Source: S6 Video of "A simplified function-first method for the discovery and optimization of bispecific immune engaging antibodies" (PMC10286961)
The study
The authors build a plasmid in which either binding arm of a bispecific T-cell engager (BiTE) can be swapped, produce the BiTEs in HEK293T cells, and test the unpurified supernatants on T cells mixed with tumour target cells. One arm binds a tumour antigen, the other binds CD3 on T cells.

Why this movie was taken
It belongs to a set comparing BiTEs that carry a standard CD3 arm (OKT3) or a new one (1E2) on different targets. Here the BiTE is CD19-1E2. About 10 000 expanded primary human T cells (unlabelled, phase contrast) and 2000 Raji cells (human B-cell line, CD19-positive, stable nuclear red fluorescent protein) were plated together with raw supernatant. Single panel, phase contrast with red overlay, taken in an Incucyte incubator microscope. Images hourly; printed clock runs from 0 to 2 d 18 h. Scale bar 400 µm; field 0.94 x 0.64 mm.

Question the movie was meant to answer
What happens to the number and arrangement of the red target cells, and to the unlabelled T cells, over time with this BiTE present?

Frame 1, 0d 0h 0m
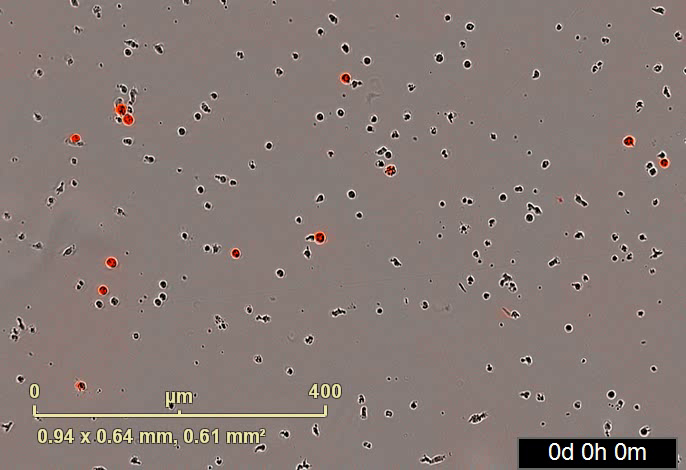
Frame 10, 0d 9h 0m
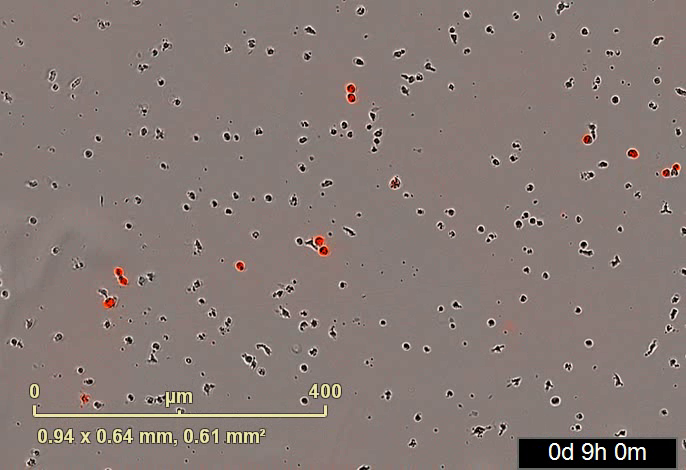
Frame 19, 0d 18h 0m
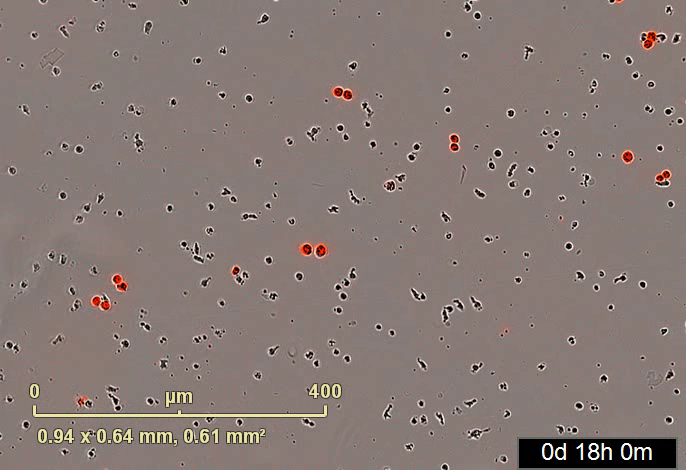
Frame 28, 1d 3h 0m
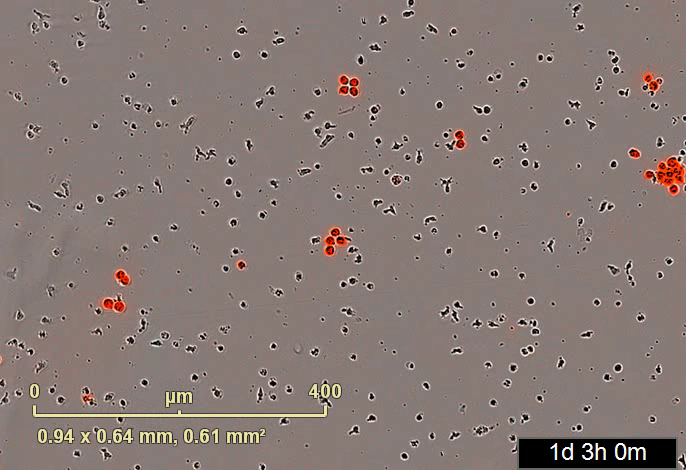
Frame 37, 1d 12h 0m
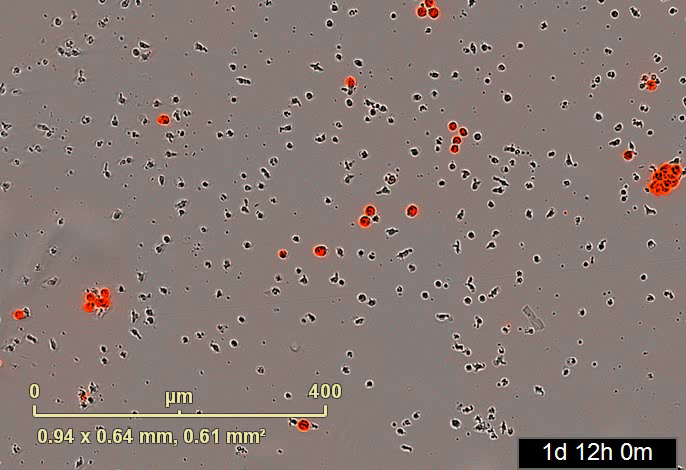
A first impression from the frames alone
Dispersing Raji clones leave one cell pinned at the founder's site while their siblings drift away. Frames: one labelled Raji is present at almost the same central spot from 0 h to 2d 18h. It becomes a pair by about 5 h and a foursome by 1d 2h. At 1d 4h the foursome scatters but one cell stays at the site. That cell gives a trio and then a foursome again by 2d 9h to 2d 10h. By 2d 14h the others have gone and one bright cell again sits at the site until the end. The upper foursome leaves at about 1d 11h and a single cell occupies its place from 1d 12h to about 2d 2h. The bottom pair also ends with one cell at its original spot. These spots move together when the whole view jumps, for example at 2d 17h, so the cells are fixed to the plate while large masses travel 100 µm or more. Established: Raji is usually treated as a loosely adherent suspension line. Inference: after division only one cell may keep a plate attachment, and its siblings are held only by cell-cell adhesion. A pinned cell that sheds daughters would seed the drifting aggregates and bias single-field counts. A sticky patch on the plastic could also do this, and identity across hourly gaps is not proven.

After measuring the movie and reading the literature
Some Raji cells stay put while sisters leave
In this one film, two spots repeatedly keep or regain one lymphoma cell while its sisters leave, but most departing clumps leave nobody behind and whole families stay put in a neighbouring well, so this looks like uneven weak sticking to the plate rather than a rule of one anchored cell per clone.

What this film cannot test comes first: frames are hourly, all Raji cells carry the same label and no membrane or contact zone is imaged. Neither attachment nor the identity of the cell that stays is shown; only positions are.

The CD19-1E2 BiTE does not act on Raji (Fig 4G), so this is a growing culture with bystander T cells. After removing stage shift, the central example is real. One cell becomes four; between 1d 3h and 1d 4h three are carried 165 µm off and one remains. That cell makes four again by 2d 9h, and again three go and one stays. The spot is occupied 65 of 67 frames, against a 99th percentile of 24 for random points. A far-right cell not in the first report does likewise after three divisions, before leaving. Four of the five later singles at these two spots settle within 3 px of the first cell's position, where only 3% of member cells in resting groups lie (the comparison is somewhat generous).

The rule does not hold beyond those two spots. Exactly one cell staying after a group of more than two breaks up is seen twice, both at one spot. In the census, 6 of 9 group losses in S6, 4 of 4 in S7 and 3 of 3 in S8 leave none; S5 offers no event. The left clone leaves whole, and in S7 many families stay whole. The bottom pair descends from a late arrival, and its survivor is 9.7 px from the first position. The upper spot was empty at 1d 11h and held a single cell an hour later, 4.5 px off on average: no better than a random member cell.

Such vacate-and-return happens twice in 11 vacations in S6, where 0.11 is expected, but the test is post hoc and gave false hits in S5. A leash, a sticky spot or a passing cell could each do it.

The best account is weak, patchy sticking to plastic for which no coating is mentioned, with relatives held by cell-cell contact and the weakest bond failing first. A sticky patch is the main rival and is not excluded. One daughter inheriting attachment is not supported. Count bias was not measured.

The paper does not discuss it. The nearest result opened is INA-6 myeloma on stroma, where half of divisions give one attached and one detached, clinging daughter (PMC11057410). What is left is a small Raji-on-plastic case from one field. Fast imaging with a membrane dye and interference reflection would separate cell from spot.

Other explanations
1. Sticky patch on the plastic that holds whichever cell lands: about 25%, not separable from cell-borne adhesion. For: two sites refilled after being empty; return to within 1-3 px over up to 60 h; a newcomer settles and stays at the bottom spot; a second cluster sits on the upper spot. Against: 9 of 11 vacated sites in S6 were not refilled within 1-2 h.
2. Programmed asymmetric division, one daughter inheriting attachment: about 4%. For: repeated singles at the central and far-right spots. Against: S7 families stay whole, S8 families leave whole, and sisters often stay side by side 10-20 h.
3. Chance drift or unrelated refilling: about 5% for the central spot (65 of 67 frames against a 99th percentile of 24). It is a fair account of the bottom pair split (9.7 px off).
4. Stage, registration or splice artefact: about 1%. Fixed debris and neighbouring clones stay aligned while the cells move; the only repeated frame is the last.
5. T cells pulling cells off: may supply force. Founder spots are lost fastest in S5, the active BiTE, but central singles sit for hours with no T cell attached. Not quantified.

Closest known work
PMC11057410 (opened), nearest: INA-6 myeloma on stromal cells. Half of divisions gave one stroma-adhering cell and one non-adhering daughter that rolled around it (median 2.5 h); half gave two stationary daughters. Same: attached and unattached relatives held by homotypic contact in a B-lineage line. Left as new: Raji, plain plastic, and one spot holding a single cell again after successive dispersals.
PMC4928115 (search abstract only): neutrophil tethers of 2-30 µm bear load under shear; a 70-114 µm excursion would need a far longer one.
PMC11011538 (search abstract only): nanotubes between B-lymphoma cells, not to plastic.
From memory only: the L1210 'baby machine'; one search did not find it.

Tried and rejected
General 'one stays' rule: census against it (6 of 9 S6, 4 of 4 S7, 3 of 3 S8 losses leave none; no events in S5).
Return accuracy against random member cells: supports central and far right, not upper or bottom.
Vacate-and-return in four Raji movies: 2 credible in S6; the S7 hit is a passing chain, the S5 hits are the clock overlay and a T-cell-bound cluster; S8 none.
Tail pointing to the site at f22: long axis 20 degrees off, but skew toward the site is negative, so no tail claimed.
Bulk jolt at the key steps: no dip in frame correlation, but correlation is low throughout (0.09-0.22), so the test is weak.
Apparent joint movement of spots at view jumps: stage shift, confirmed and removed.

